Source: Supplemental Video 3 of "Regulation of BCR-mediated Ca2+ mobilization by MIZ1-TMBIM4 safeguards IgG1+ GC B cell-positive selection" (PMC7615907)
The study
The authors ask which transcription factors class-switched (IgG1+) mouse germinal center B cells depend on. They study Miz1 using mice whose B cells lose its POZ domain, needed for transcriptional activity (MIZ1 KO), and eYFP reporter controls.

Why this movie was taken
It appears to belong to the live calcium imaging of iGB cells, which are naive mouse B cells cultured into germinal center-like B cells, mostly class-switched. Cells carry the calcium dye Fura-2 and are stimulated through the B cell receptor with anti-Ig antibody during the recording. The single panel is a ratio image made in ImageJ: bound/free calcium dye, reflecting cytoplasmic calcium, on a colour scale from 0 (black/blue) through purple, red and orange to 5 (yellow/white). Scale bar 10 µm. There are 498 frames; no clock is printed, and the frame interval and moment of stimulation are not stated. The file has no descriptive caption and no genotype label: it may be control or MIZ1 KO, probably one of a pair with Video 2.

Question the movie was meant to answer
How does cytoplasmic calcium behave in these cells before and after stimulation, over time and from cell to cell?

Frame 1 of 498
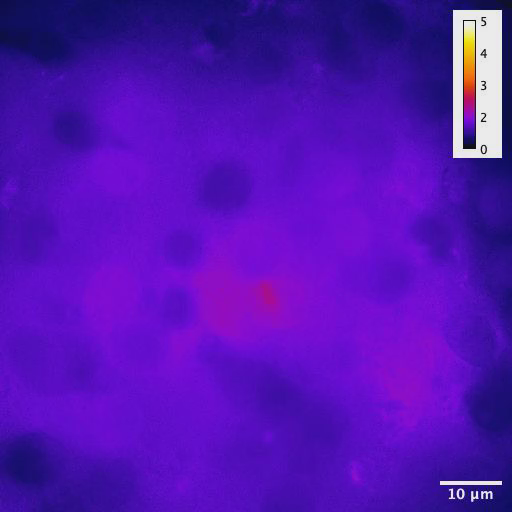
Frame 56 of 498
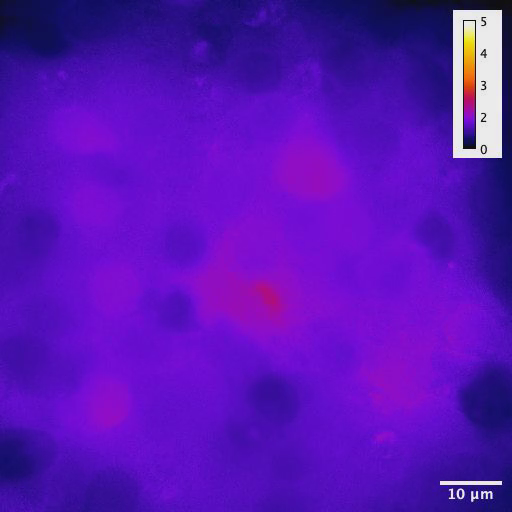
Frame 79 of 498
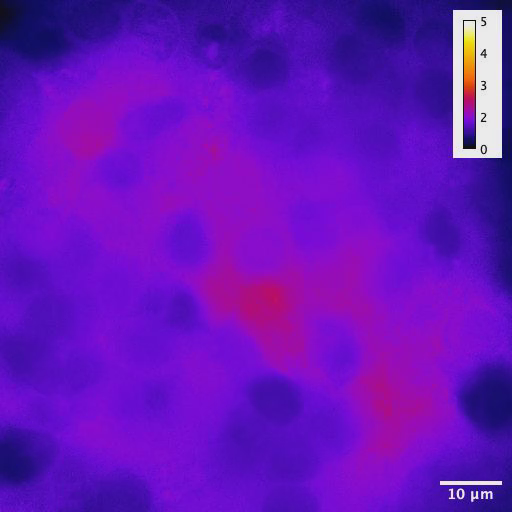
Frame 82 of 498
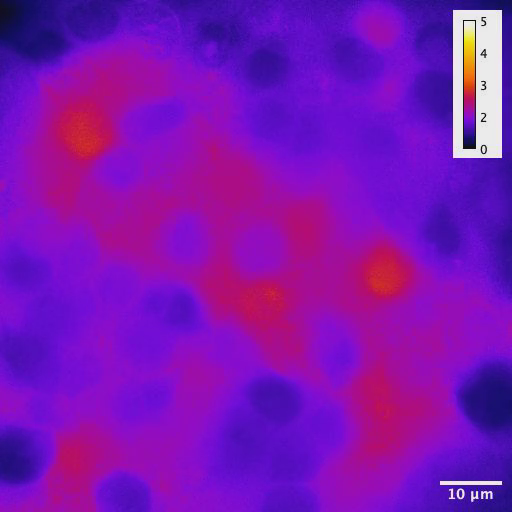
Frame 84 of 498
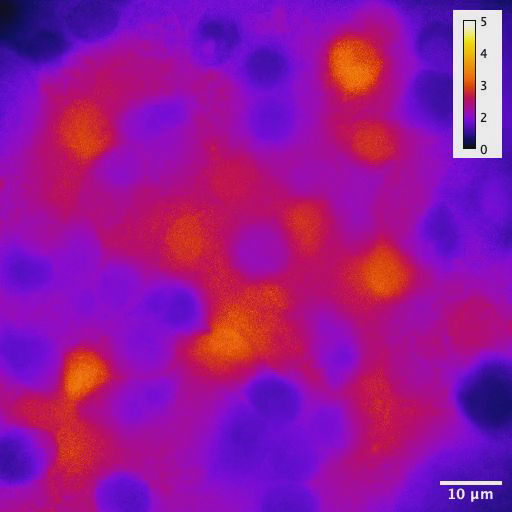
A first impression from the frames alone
Scattered pulsing is common before the surge and nearly disappears afterwards. Frames: in the first 75 frames at least six different small cells brighten and recover (examples at 29, 43, 56, 57 and 72). In the roughly 200 frames after 291, only the large upper-left edge cell pulses clearly, with at most faint events elsewhere. Inference: the early pulses may need surface receptor or a sensitive signalling state, and receptor internalization or inhibitory feedback after anti-Ig would then silence them. If so, the loss is a refractory state that mean calcium does not reveal, since the mean returns to baseline. The edge cell keeps its pattern, which fits a different driver. Alternatives are settling after loading or mounting, focus drift, dye loss, or shift of the cells.

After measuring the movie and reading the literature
Large resting calcium pulses fade after antibody surge
In one movie of Miz1-deficient B cells, eight interior cells flashed with calcium in the minute before antibody, and at seven of those eight positions later flashes were less than 40% as large, while one edge cell kept pulsing at full size; whether the antibody caused this was not tested.

What is missing comes first. No vehicle-only, washout or re-stimulation recording exists among the files, and the only comparable movie has too few pulses to act as a replicate. The cause is therefore untested.

What is seen holds for one field. Stills in Fig. 5B identify it as MIZ1 KO, at about one frame per second, with anti-Ig near frame 60. In frames 1-59 I count ten cell-sized calcium pulses, nine of them in eight interior or right-margin cells and one in the upper-left edge cell. In the last 269 frames there are six events, 1.3 per 59 frames: two from the edge cell, a drifting spot, a lasting riser, and two weak interior pulses. At seven of the eight early positions the largest later rise is below 40% of the early one; at the eighth it is unchanged. The edge cell is not reduced. A grid that ignores where pulses occurred agrees: 30 of 156 sites exceed 0.03 before, and 1, 5, 2, 9 and 0 in later windows. Sites chosen for late activity were about as active before, so the fall is not a selection effect.

This is not loss of sight: early pulses pasted into late frames were found 55 of 56 times, and cell contrast is not lower late.

Several measurements limit the claim. At threshold 0.02 inverted data give ten late events against six real ones, and inverted events also decline over time, though five of six early ones are pulses ending. Lower thresholds show no contrast. Activity partly returns at frames 378-436, and one lower-left cell keeps flickering. So large pulses become rare; smaller ones cannot be judged, and pulsing is not abolished.

On cause, the early rate did not fade before addition, which weakens settling, but a minute is short. Addition disturbs the image in both movies. Receptor internalisation, store depletion, feedback and faster pumping all fit and cannot be separated. The edge cell may be another cell type, but the frame border and glare prevent a test.

Video 2 (eYFP) has one interior pulse before and almost none late, and its inverted data behave the same way. More resting pulsing in the knockout is a hint from one field each.

The paper plots 25-cell means; I found no single-cell pulses described. The nearest opened paper, PMC8060033, reports a declining anti-IgM response attributed to internalisation or pumps. What remains new is a small, uncontrolled before-and-after count.

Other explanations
1. Settling after loading or mounting (about 20%). For: no vehicle recording, short baseline. Against: no decline across frames 10-59, five more events at 68-79, though these overlap addition and surge onset.
2. Fluid addition itself, mechanical or diluting a secreted trigger (about 15%). For: image jumps at about frames 59-69 in both movies, lasting shift about 2.5 half-size pixels in the main movie. Against: events continue just after it.
3. Focus drift, dye loss or haze (about 10%). For: wide-field ratio image with strong stray light, no raw channels. Against: pasting test, preserved contrast, full-size edge cell.
4. Movement (about 5-10%). For: falls decline along with rises, and low-threshold events look like motion. Against: large early pulses fill whole cells in place; 5 of 6 early falls are followers of pulses.
Separate question, genotype: more resting pulsing in MIZ1 KO, 9 interior events versus 1 in eYFP; main-movie pulses pasted into Video 2 found 48/56 at full size but only 22/56 at half. One field each, so untested.

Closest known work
Nearest: PMC8060033 (opened), mouse B cells with a calcium sensor. Same: anti-IgM response lasting over 3 min and declining, "probably due to BCR internalization or the activity of ion pumps"; repeat peaks if antibody is washed out before internalisation; calcium fluctuates in GC B cells in vivo. Differs: in the passages read, no spontaneous pulses counted before versus after. What is left as new is only that count, in one MIZ1 KO iGB field.
PMC7615907 (source, opened): same recordings, mean flux only. PMC4702216 (opened): sporadic short calcium signals in B cells in living mice; no anti-Ig before/after in the passages read. PMC5747518 (opened): spontaneous transients in T cells without antigen. PMC10615893 (opened with a term search, no match): SOCE in GC B cells. PMC10641176 (abstract opening only): antigen-induced oscillations in Jurkat T cells.

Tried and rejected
Low thresholds with small areas (0.012-0.018) gave no contrast and as many falls as rises: not used, and weak pulses may persist. Sensitivity loss: pasting test, rejected; a first version at 0.03 recovered one weak pulse only 2/12. Selection of active sites: grid test, rejected. Focus loss: contrast and registration, not supported. Inverted data as a control came out partly against the count at 0.02, so the claim is narrowed to large pulses. 'Only the edge cell' was revised: weak interior events at frame 394 and flicker in one cell. Genotype difference kept as a hint only.

